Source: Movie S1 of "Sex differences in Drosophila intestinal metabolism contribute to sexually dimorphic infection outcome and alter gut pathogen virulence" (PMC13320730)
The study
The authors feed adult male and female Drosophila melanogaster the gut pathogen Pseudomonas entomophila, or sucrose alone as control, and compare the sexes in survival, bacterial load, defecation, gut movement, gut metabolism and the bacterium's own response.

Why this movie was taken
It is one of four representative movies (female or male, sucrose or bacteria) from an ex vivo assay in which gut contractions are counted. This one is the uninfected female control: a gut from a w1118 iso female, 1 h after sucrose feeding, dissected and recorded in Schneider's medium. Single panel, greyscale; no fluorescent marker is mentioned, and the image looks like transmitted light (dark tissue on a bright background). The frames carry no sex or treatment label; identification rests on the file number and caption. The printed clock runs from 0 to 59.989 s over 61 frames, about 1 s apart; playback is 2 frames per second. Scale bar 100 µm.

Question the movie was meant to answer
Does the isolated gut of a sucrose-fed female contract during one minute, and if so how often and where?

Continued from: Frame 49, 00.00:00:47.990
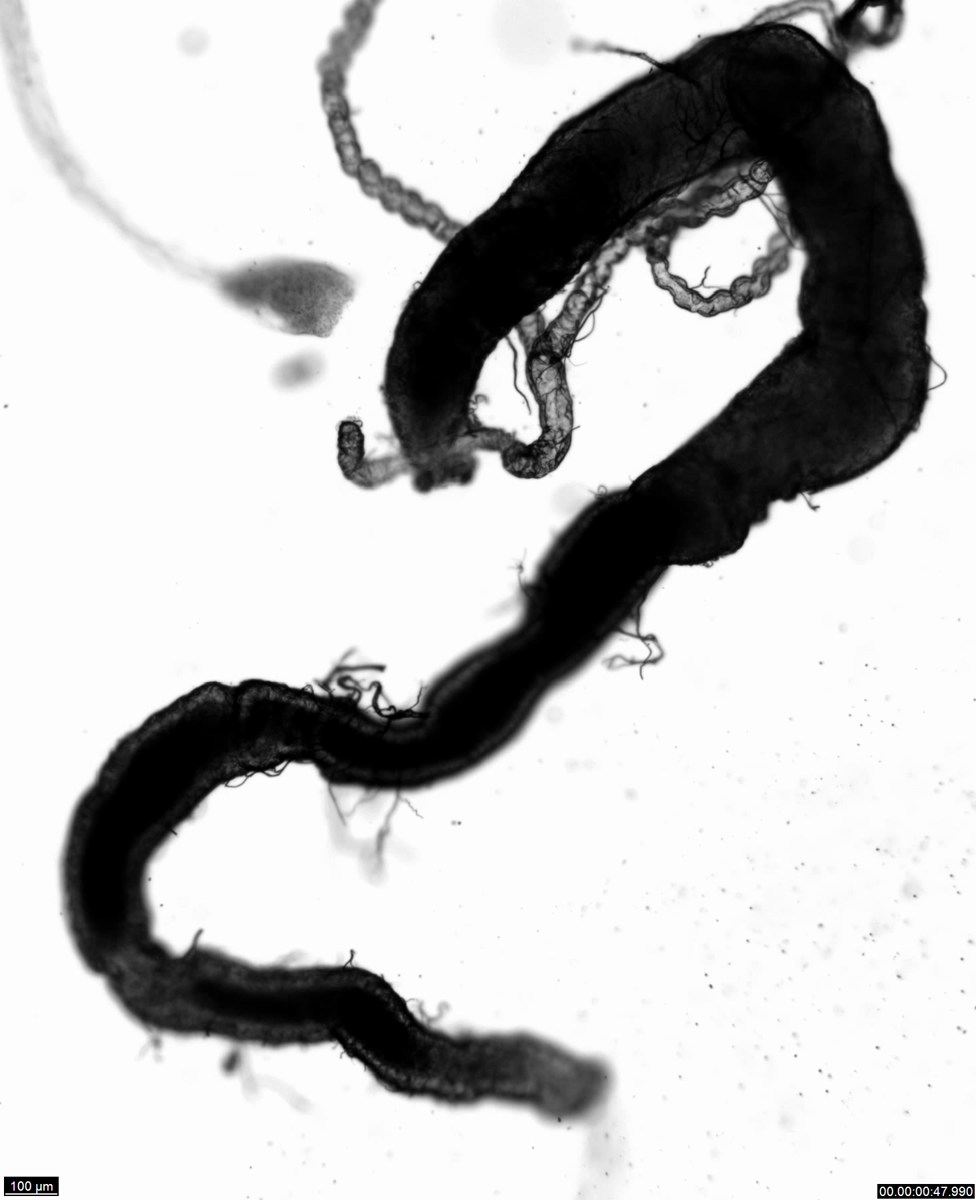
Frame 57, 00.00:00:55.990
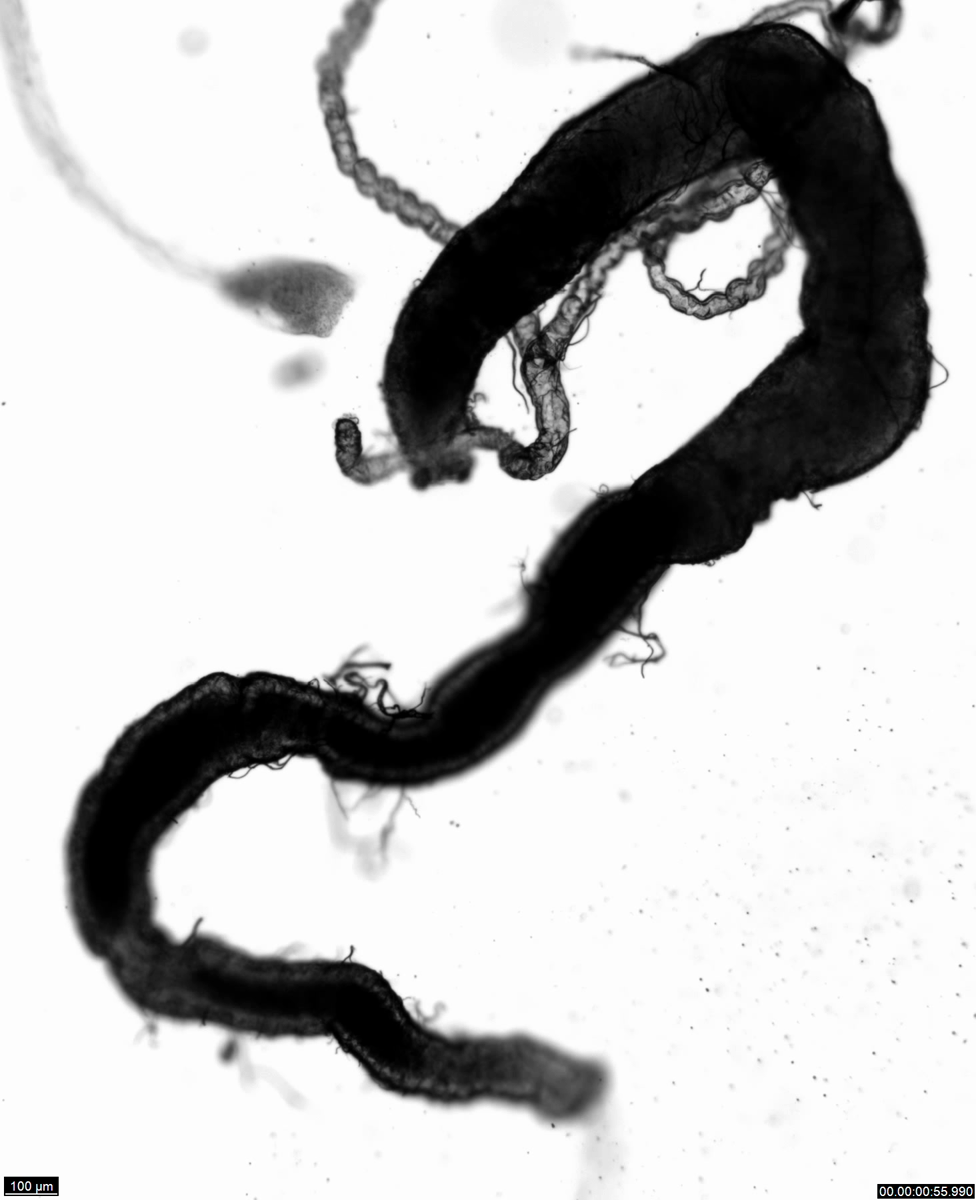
The gut's narrow loop is slowing down, again without a contraction cycle. The creased bend and the near part of the anterior limb shift only about 20 µm, against about 30 µm in the previous interval, and the last sizeable step, about 7 µm, comes at 55-56 s. The direction is unchanged and there is no recoil, while the far end hardly moves. Such a fading, one-way movement resembles the broad segment's earlier settling, so elastic uncoiling looks more likely than rhythmic gut muscle, although longitudinal tone that pulls and holds cannot be excluded. The broad segment's free end drifts back by about 7 µm.

The outer wall of the curve still carries the shallow notch it has had since the first frame, slightly sharper now; that fits a standing fold rather than a new contraction. The gap in the core at the upper bend keeps shrinking, while the lower bend's interruption persists, with no travelling ring.

The ureter is the part that cycles. It jerks about 11 µm toward its attachment at 48-49 s, pulling both joined tubules with it, and then slides back and forth by 3-6 µm with peaks near 49, 51, 53 and 55 s. The neighbouring gut wall moves far less, so this is probably ureter muscle, perhaps helping to empty the tubules. At 56 s, the gut itself still offers no clear countable squeeze.

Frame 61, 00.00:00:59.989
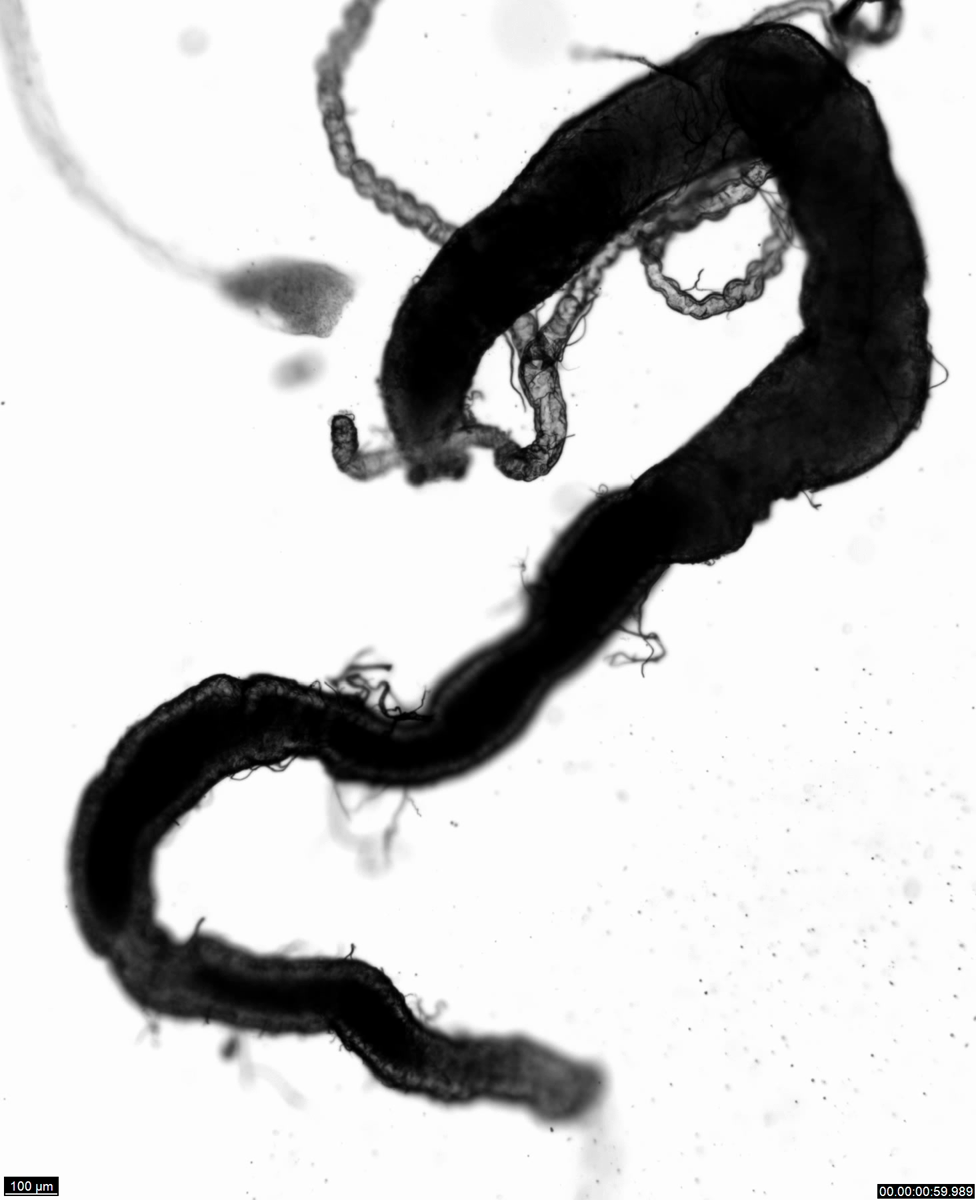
The gut's narrow loop is almost at rest in these last four seconds, with no squeeze-and-relax cycle: the creased bend and anterior limb hold within about 5 µm. Its swing has thus faded without recoil, which supports elastic uncoiling or settling, though longitudinal-muscle tone could also level off this way. The broad segment's free end, by contrast, drifts back by about 9 µm with the curled tube beside it, faster than before, so part of the first swing is being undone. The ureter peaks again near 57 s, slides back and starts another excursion. The crease, the outer notch and the lower interruption in the opaque core persist, so circular muscle is not visibly propelling contents.

Over the minute, this gut bends and swings first in the broad segment and then, in small jerks, in the narrow loop, but I see no clear gut contraction to count. Only the ureter moves repeatedly to and fro. That does not show the gut muscle is inactive: sustained tone would look still, twitches well under a second could fall between frames, and the dense broad segment hides its lumen. One gut also cannot set the female baseline; that needs the counts from replicate guts.

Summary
This isolated midgut depends on its own visceral muscle, remaining nerve endings and gut hormones. From other work, circular fibres squeeze the tube and longitudinal fibres shorten it. Here the gut swings and bends, with no countable squeeze-and-relax cycle; only the ureter moves repeatedly to and fro.

From 0 to 16 s, the broad, probably posterior, segment pivots with its Malpighian tubules, then nearly stops. Its free end later drifts back by nearly 30 µm (32-60 s), a partial return. The narrow, probably anterior, loop takes its first small step at 6-7 s. From about 15 to 56 s it swings toward the broad segment and closes somewhat, much of it in steps of 7-25 µm lasting one or two seconds, then nearly rests by 60 s. Specks beside the loop move with these steps but less far, and distant particles only drift slowly the other way. A current is thus unlikely to cause the steps; brief longitudinal pulls that hold, or stick-and-slip uncoiling, could.

The gap in the opaque core at the creased upper bend shrinks through the minute, to about half by 48 s. Contents may have crept in, or the wall may have folded or shortened there. No travelling constriction accompanies this, so active transport is not established.

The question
The movie answers the question partly. The gut moves during the minute, but I cannot identify a discrete contraction of the gut tube, so my count is zero. The 0 and 16 s frames show the broad segment's swing; the 16, 32 and 48 s frames show the narrow loop's; the 48 and 60 s frames show it fading. The other movies of the set show what clear events look like: the sucrose-fed male gut swings quickly and returns about every 11-13 s, and the infected male gut forms a ring near its end. Neither pattern appears here. The loop's steps are the best candidates for gut-muscle activity, but none recoils. A closely similar published assay recorded every 200 ms and counted any visible contraction in any gut region [PMC13671641]; by that rule the steps might be counted, and faster twitches could fall between these frames. The dense broad segment also hides its lumen, and one gut cannot set the female baseline.

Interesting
1. The ureter slides 3-13 µm along its axis and back more than ten times, often about every 2 s (19-27 s and 49-57 s), while its attachment and the gut wall stay within about 1 µm. Its circular and longitudinal muscle [PMC7093152] probably causes this at its lowest stretch. I am sure of the movement, moderately sure of the cause; one frame per second may misstate the rhythm. Faster imaging with a muscle calcium reporter would test it.

2. The core gap at the creased upper bend shrinks while the lower bend's interruption remains. Contents may be redistributing locally, or the wall folding over the gap. I am fairly sure of the change, unsure of its cause. Dyed food and simultaneous imaging of muscle calcium and wall shape could distinguish these.

3. Two tracheal stubs on the narrow loop's inner wall come closer, from about 215 to 160 µm, yet the gut's midline shortens by only about 2%. Bending therefore explains most of it, whether passive or pulled by longitudinal muscle on the inner side. Labelled muscle nuclei tracked in three dimensions, with and without calcium in the medium, would separate these.

4. The lower bend's pale interruption lasts the minute, perhaps marking a regional boundary with sustained circular tone. A fixed fold or empty stretch is equally possible, so confidence is low. Relaxing the muscle, then staining actin and regional markers, would show whether it opens and where it lies.

